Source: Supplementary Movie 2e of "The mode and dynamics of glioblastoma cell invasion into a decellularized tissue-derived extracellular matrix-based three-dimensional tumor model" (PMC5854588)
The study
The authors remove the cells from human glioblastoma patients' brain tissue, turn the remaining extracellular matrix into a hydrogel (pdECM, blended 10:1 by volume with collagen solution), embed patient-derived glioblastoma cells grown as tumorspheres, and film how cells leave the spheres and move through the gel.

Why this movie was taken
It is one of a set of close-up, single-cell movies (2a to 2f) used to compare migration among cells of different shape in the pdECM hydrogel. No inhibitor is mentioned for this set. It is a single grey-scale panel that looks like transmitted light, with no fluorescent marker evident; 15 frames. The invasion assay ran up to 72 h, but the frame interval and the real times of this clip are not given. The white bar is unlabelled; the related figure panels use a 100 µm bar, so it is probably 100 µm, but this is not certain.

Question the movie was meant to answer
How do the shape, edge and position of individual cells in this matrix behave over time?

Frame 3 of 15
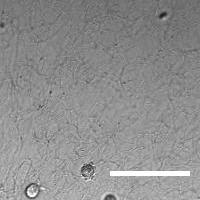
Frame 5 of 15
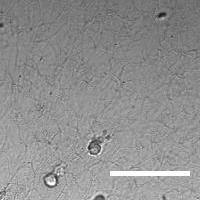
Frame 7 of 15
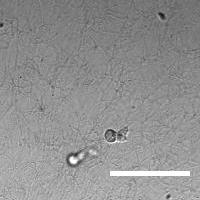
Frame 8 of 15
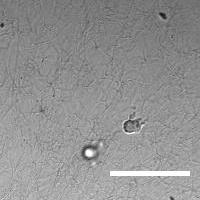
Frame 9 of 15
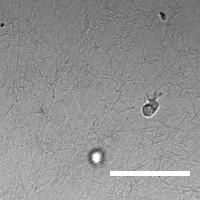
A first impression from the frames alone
Successive cells reuse the same places, as if following a shared corridor. By eye, three projected positions recur. The cell entering at frame 15 lies within about 2-3 µm (if the bar is 100 µm) of where the neighbour was at frame 3. The neighbour at frame 8 lies within about 2-3 µm of the tracked cell's frame 1 position, and within about 10 µm of its frame 5 position. At frames 12-15 the neighbour parks about 10 µm from where the tracked cell was at frame 6. The notes treat each cell as running its own cycle and do not report this reuse. Cells could be following a pre-existing loose track, a path opened by an earlier cell, or an adhesive trail. All might also simply be leaving one sphere that lies out of view. The neighbour is strongly defocused, so it may be at another depth, and the overlap in projection could be chance.

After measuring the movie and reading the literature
Apparent shared cell corridor is not demonstrated
Three brain-tumour cells come close to one another's earlier positions in a flat image, but the two tracks that can be compared cross rather than follow each other, and the cells are focused differently where they meet, so a shared corridor is not shown.

First, what is missing: the clip has no depth, so whether any two cells occupied the same place cannot be tested.

Do glioblastoma cells leaving a sphere reuse one another's route, or only come near the same points in a flat picture? The three claimed coincidences are there in 2D (3 of 3). With the bar taken as 100 µm, the frame-15 entrant lies 3.0 µm from the neighbour's frame-3 position; the neighbour at frame 8 lies 4.4 µm from the tracked cell's first position; and at frames 12-15 it rests 11-15 µm from the tracked cell's frame-6 position. A fixed speck rules out stage drift.

A corridor needs similar routes, similar depth and more overlap than chance. Routes fail in the one comparable pair: 10 of 12 neighbour steps run at 66 degrees or more to the nearest step of the tracked cell. The tracked cell is never seen on the neighbour's lower-left leg, and the entrant is visible for only two frames.

Chance is mixed. With a common source assumed, overlap within 20 µm is unusual (p 0.007-0.014), which counts against pure drift. Overlap within 10 µm (0.08-0.11), mean distance (0.06-0.09) and closest earlier approach (0.11-0.18) are not. This is one pair, thresholds were chosen afterwards, and parking weighs heavily.

Focus suggests different depths but does not measure them: at frames 8-11 the neighbour has a bright centre and dark ring where the tracked cell had been in focus, though the contrast is weaker at frames 12-13. The fibre pattern changes steadily, by focal slide or remodelling.

Recurrence: in 0 of 3 sister close-ups do other cells come within 30 µm of earlier lead positions. In movie 1d a weak signal at about 6 h disappears after masking lingering cells, while a planted 20% reuse is detected. Movie 1a is positive unmasked and underpowered masked, so inconclusive.

The source paper already proposes 'invasion-tracks generated by front leading cells' from overlapping trajectories, plotted from a common origin. Fig 5B appears to show this clip; Figs 3 and 7 and Supplementary Fig 2 show no path-reuse data. Elsewhere tumour cells follow hyaluronan-rich trails (PMC9091308) or leave lasting channels (PMC6175826).

I favour outward-moving cells crossing in projection (about 60%). A permissive patch or earlier track remains possible. Cause is untested, and the claim concerns three cells in one movie.

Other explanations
1. Track opened by an earlier cell, the authors' 'invasion-tracks' (about 13%). For: the paper infers such tracks; plastic gels can keep channels (PMC6175826); 20 µm overlap p about 0.01; C enters 3 µm from B's entry. Against: B crosses A's route, has no visible predecessor on the lower-left leg (an earlier cell before the clip is not excluded), and no channel is visible.
2. Pre-existing loose seam, soft region or aligned fibres (about 15%). For: same overlap; a permissive patch rather than a line would allow crossing headings; lower-left fibres run at 42-70 degrees in 14 of 15 frames. Against: frame 7 reads 140 degrees, coherence is only 0.07-0.32 and similar in an unused region.
3. Adhesive or hyaluronan-rich trail (about 5%). For: known in breast cancer cells. Against: no marker; headings do not follow.
4. Contact or chemotactic following of A by B (about 2%). Against: B parks while A moves on.
Undecided: about 5%.

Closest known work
PMC5854588 (source, opened; nearest): same cells and gel, states overlapping trajectories and presumed invasion-tracks. Differs: population tracks, not this clip; no depth or randomisation test in the passages read. Left as new: only one two-frame entry coincidence and one post hoc overlap.
PMC9091308 (opened, passages): breast cancer cells follow hyaluronan- and vesicle-rich trails; reduced on hyaluronan removal. Differs: other cells, labelled trails, actual leader-follower tracking.
PMC6175826 (opened, passages): cells in plastic hydrogels leave lasting channels. Differs: engineered gel, breast cancer cells; passages read do not show reuse by followers.
PMC9110550 (keyword search in full text, no match; abstract read): invasion along collagen channels.
PMC10980809, PMC10937189 (abstracts only): microinterface-guided migration; glioma N-cadherin and environment.

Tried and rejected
- Stage drift or splicing as cause: rejected; speck fixed, fibre correlation decays smoothly apart from frame 2 (0.45 against 0.65 at frame 3), a probable focus jump.
- Fibre alignment as a corridor: inconclusive.
- Common-source null: run on request; 20 µm overlap p 0.007-0.014 speaks against pure common drift, the other three statistics do not reach 0.05.
- Whole-sphere recurrence. Unmasked 1d: 0.069 ±0.021 at about 6 h and 0.057 ±0.027 at about 12 h; visited-pixel version without masking 0.034 ±0.013 and 0.013 ±0.012, so weakly positive at 6 h. After masking lingering cells: 0.026 ±0.020 and 0.003 ±0.024, planted 20% reuse about 0.25. Reuse weaker than the planted level is not excluded.
- 1a was positive unmasked (0.175 ±0.029 and 0.107 ±0.023; 0.084 ±0.018 and 0.029 ±0.012); masking leaves it underpowered. This goes against my reading unless lingering cells explain it; its gel is not identified in the file.
- 3D position matching: cannot be run, no z-stack.

